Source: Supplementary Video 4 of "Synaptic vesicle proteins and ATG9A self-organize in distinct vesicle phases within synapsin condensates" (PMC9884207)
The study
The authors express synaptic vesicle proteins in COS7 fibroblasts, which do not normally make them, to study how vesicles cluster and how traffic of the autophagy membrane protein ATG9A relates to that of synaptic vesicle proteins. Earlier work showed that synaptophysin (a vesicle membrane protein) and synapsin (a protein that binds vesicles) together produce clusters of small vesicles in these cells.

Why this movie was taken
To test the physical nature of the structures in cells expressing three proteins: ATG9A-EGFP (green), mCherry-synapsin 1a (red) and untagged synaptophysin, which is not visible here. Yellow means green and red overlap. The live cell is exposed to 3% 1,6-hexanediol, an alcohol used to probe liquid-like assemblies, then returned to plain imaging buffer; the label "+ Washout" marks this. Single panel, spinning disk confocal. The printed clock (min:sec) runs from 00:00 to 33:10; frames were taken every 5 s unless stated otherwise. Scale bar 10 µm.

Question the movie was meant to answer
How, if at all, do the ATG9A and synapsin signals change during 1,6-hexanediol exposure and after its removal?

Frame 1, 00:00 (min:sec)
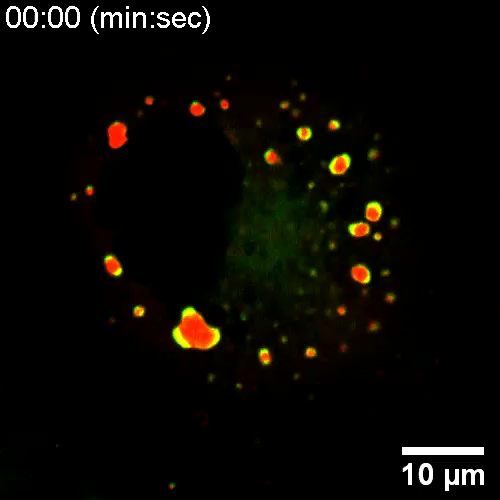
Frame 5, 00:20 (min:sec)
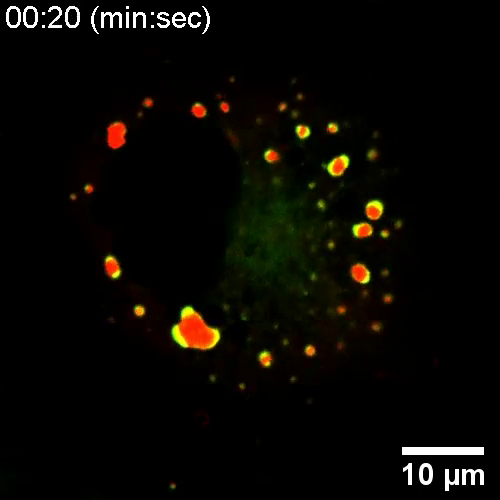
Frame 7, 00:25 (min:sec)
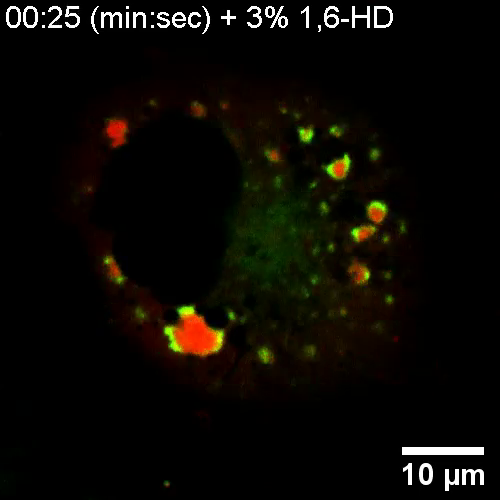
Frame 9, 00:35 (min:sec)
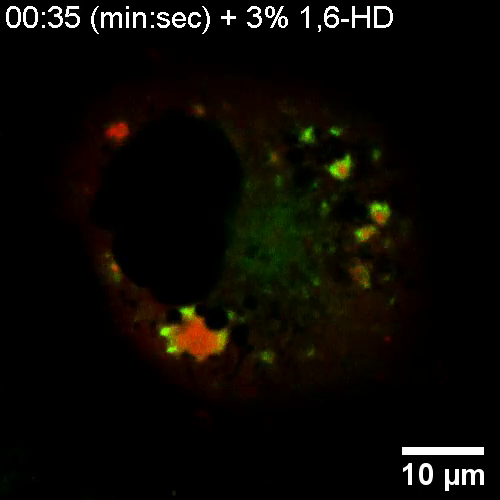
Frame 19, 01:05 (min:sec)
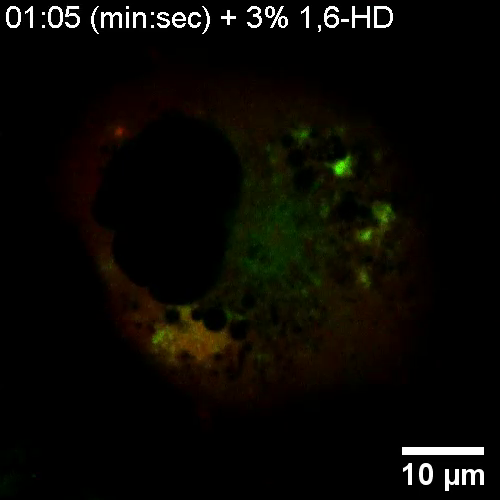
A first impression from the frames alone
ATG9A caps blur into the synapsin core before the cluster scatters: hexanediol may remove immiscibility before it removes cohesion. Frames: at 00:25 the caps are still distinct around a bright core. Around 00:50-01:05 the ATG9A caps blur and the area becomes one broad patch holding both proteins, with a shrinking ATG9A-rich remnant. Only later does the patch thin out. Inference: the contacts that keep like vesicles together may fail before those holding the whole cluster, giving a transient one-phase state between two phases and dispersal. The phases then separate again after washout. This intermediate says more about the sorting force than the end states do. Alternatives: synapsin loss unmasks ATG9A already in the core, or the caps collapse over the core out of plane.

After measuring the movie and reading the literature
Vesicle caps blur together as clusters dissolve
In one cell, when an alcohol dissolves clusters made of two kinds of vesicle, ATG9A signal spreads into the neighbouring region within seconds in five of six measured clusters, while the shared glue protein synapsin is already leaving; whether the two kinds of vesicle really mix cannot be told, because the second kind is not labelled.

What this movie cannot decide comes first: synaptophysin is unlabelled, there is one focal plane and one hexanediol dose, and no other movie of the paper has the two subphases. Mixing of the two vesicle types is therefore untested.

Before hexanediol, the largest cluster is a synapsin-bright core, presumably rich in synaptophysin vesicles, capped by ATG9A. The first reader saw the caps blur into the core and proposed that hexanediol removes the tendency to stay apart before it removes what holds the cluster together.

The blurring is real. ATG9A in a fixed core mask rises from about 49 to 58 within 10 s of the first hexanediol frame and to 62 by 01:00, while caps fade from 230 to 59. The deepest core rises from about 42 to 64. With fixed masks, 5 of 6 capped clusters in this cell rise after the first drug frame; the sixth does not. A comparison cluster poor in ATG9A stays below its starting level by one measure but gains 9 grey levels by another, so it is not a clean control. Small clusters are near the resolution limit, and flattening or focus shift at the solution change is possible.

The order of events is ambiguous. Colour differences fade before ATG9A leaves in 6 of 6 clusters, and before core synapsin halves in 4 of 6, by 3-9 s. This leans towards the first reader, but free vesicles would also cross a short distance before a long one, and saturated synapsin makes its half-time look late. In the largest cluster the two halve nearly together, 17 and 20 s, and the patch is already spreading. A lasting mixed patch is seen in 1 of 6; one cluster instead becomes a compact ATG9A clump almost free of synapsin for minutes. Synapsin belongs to both subphases, so red-green overlap is no proof of mixed vesicles.

The plainer account, inferred, is that hexanediol loosens synapsin-dependent holding in general: synapsin, which exchanges fast (Fig. 2c,d), leaves, and vesicles wander. A simple diffusion model underpredicted early core ATG9A, so flow, flattening or movement in depth must contribute, or that account is incomplete.

The paper shows before, 5 min and washout images, not this intermediate; Supplementary Figs 6 and 7 have no hexanediol. The nearest other opened paper shows dispersal without subphases. What is new is a description from one cell.

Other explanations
1. Immiscibility fails before cohesion, a one-phase state (first reader): about 15%. For: absolute ATG9A rises in the core (5 of 6), so its stated refuter is not met; colour spread falls before ATG9A disperses in 6 of 6, and before core synapsin halves in 4 of 6. Against: a lasting mixed patch in 1 of 6 only; R1 ends as a compact, synapsin-poor ATG9A clump (p99 about 200 at f30, 120 at f63); synapsin loss and expansion overlap with mixing. Synaptophysin is unseen, and synapsin is normally in both subphases (Fig. 4d), so red-green overlap does not show mixed vesicle types.
2. Caps collapse over the core, or flattening or focus shift: about 15%. For: total green (175k -> 210k) and red (328k -> 415k) both jump at f5-6; R4 rises only at that step. Against: in the largest cluster core ATG9A is flat at f6 (48) and climbs at f8-17. Not excluded without z data.
3. Synapsin loss unmasks ATG9A already there (including relief of EGFP quenching by mCherry): about 10%. For: the ATG9A-poor cluster also gains 9 grey levels after f6 with a fixed mask. Against: no rise over its pre-drug value, and larger gains beside caps (15-151 levels in 5 clusters). It does explain much of the orange-to-yellow change, since red falls about 65%.

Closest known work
Nearest: PMC9884207 (opened): same movie; reports segregation and reversible dispersion, not the intermediate or its order. PMC7801664 (opened, hexanediol passages): 3% hexanediol reversibly disperses synapsin and synaptophysin in these cells; no ATG9A or subphases. PMC11367939 (opened, passages): without synapsin the two vesicle types stay separate and scattered, while on giant endosomes the proteins mix; no hexanediol. PMC11230906 (not opened, abstract listing): tunable miscibility of protein condensates; no vesicles. Left as new: only the seconds-scale description of ATG9A spreading into the core during dispersal, in one cell. Searches found nothing closer.

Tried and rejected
Red-to-green crosstalk as the source: rejected, wrong sign. Repeated frames as the cause: harmless. Colour change from red loss alone: rejected for the 5 clusters with an absolute rise, though unmasking is not fully excluded because the comparison cluster is not clean. Simple 2D diffusion as the whole account: inadequate before f14. Moving core mask for the big cluster after f20: discarded, it jumped elsewhere. Green-red correlation as proof of mixing: not used alone, since it rises whenever a patch stands above cytosol. Claim that 6 of 6 rise and the capless cluster does not: withdrawn, mask-dependent.

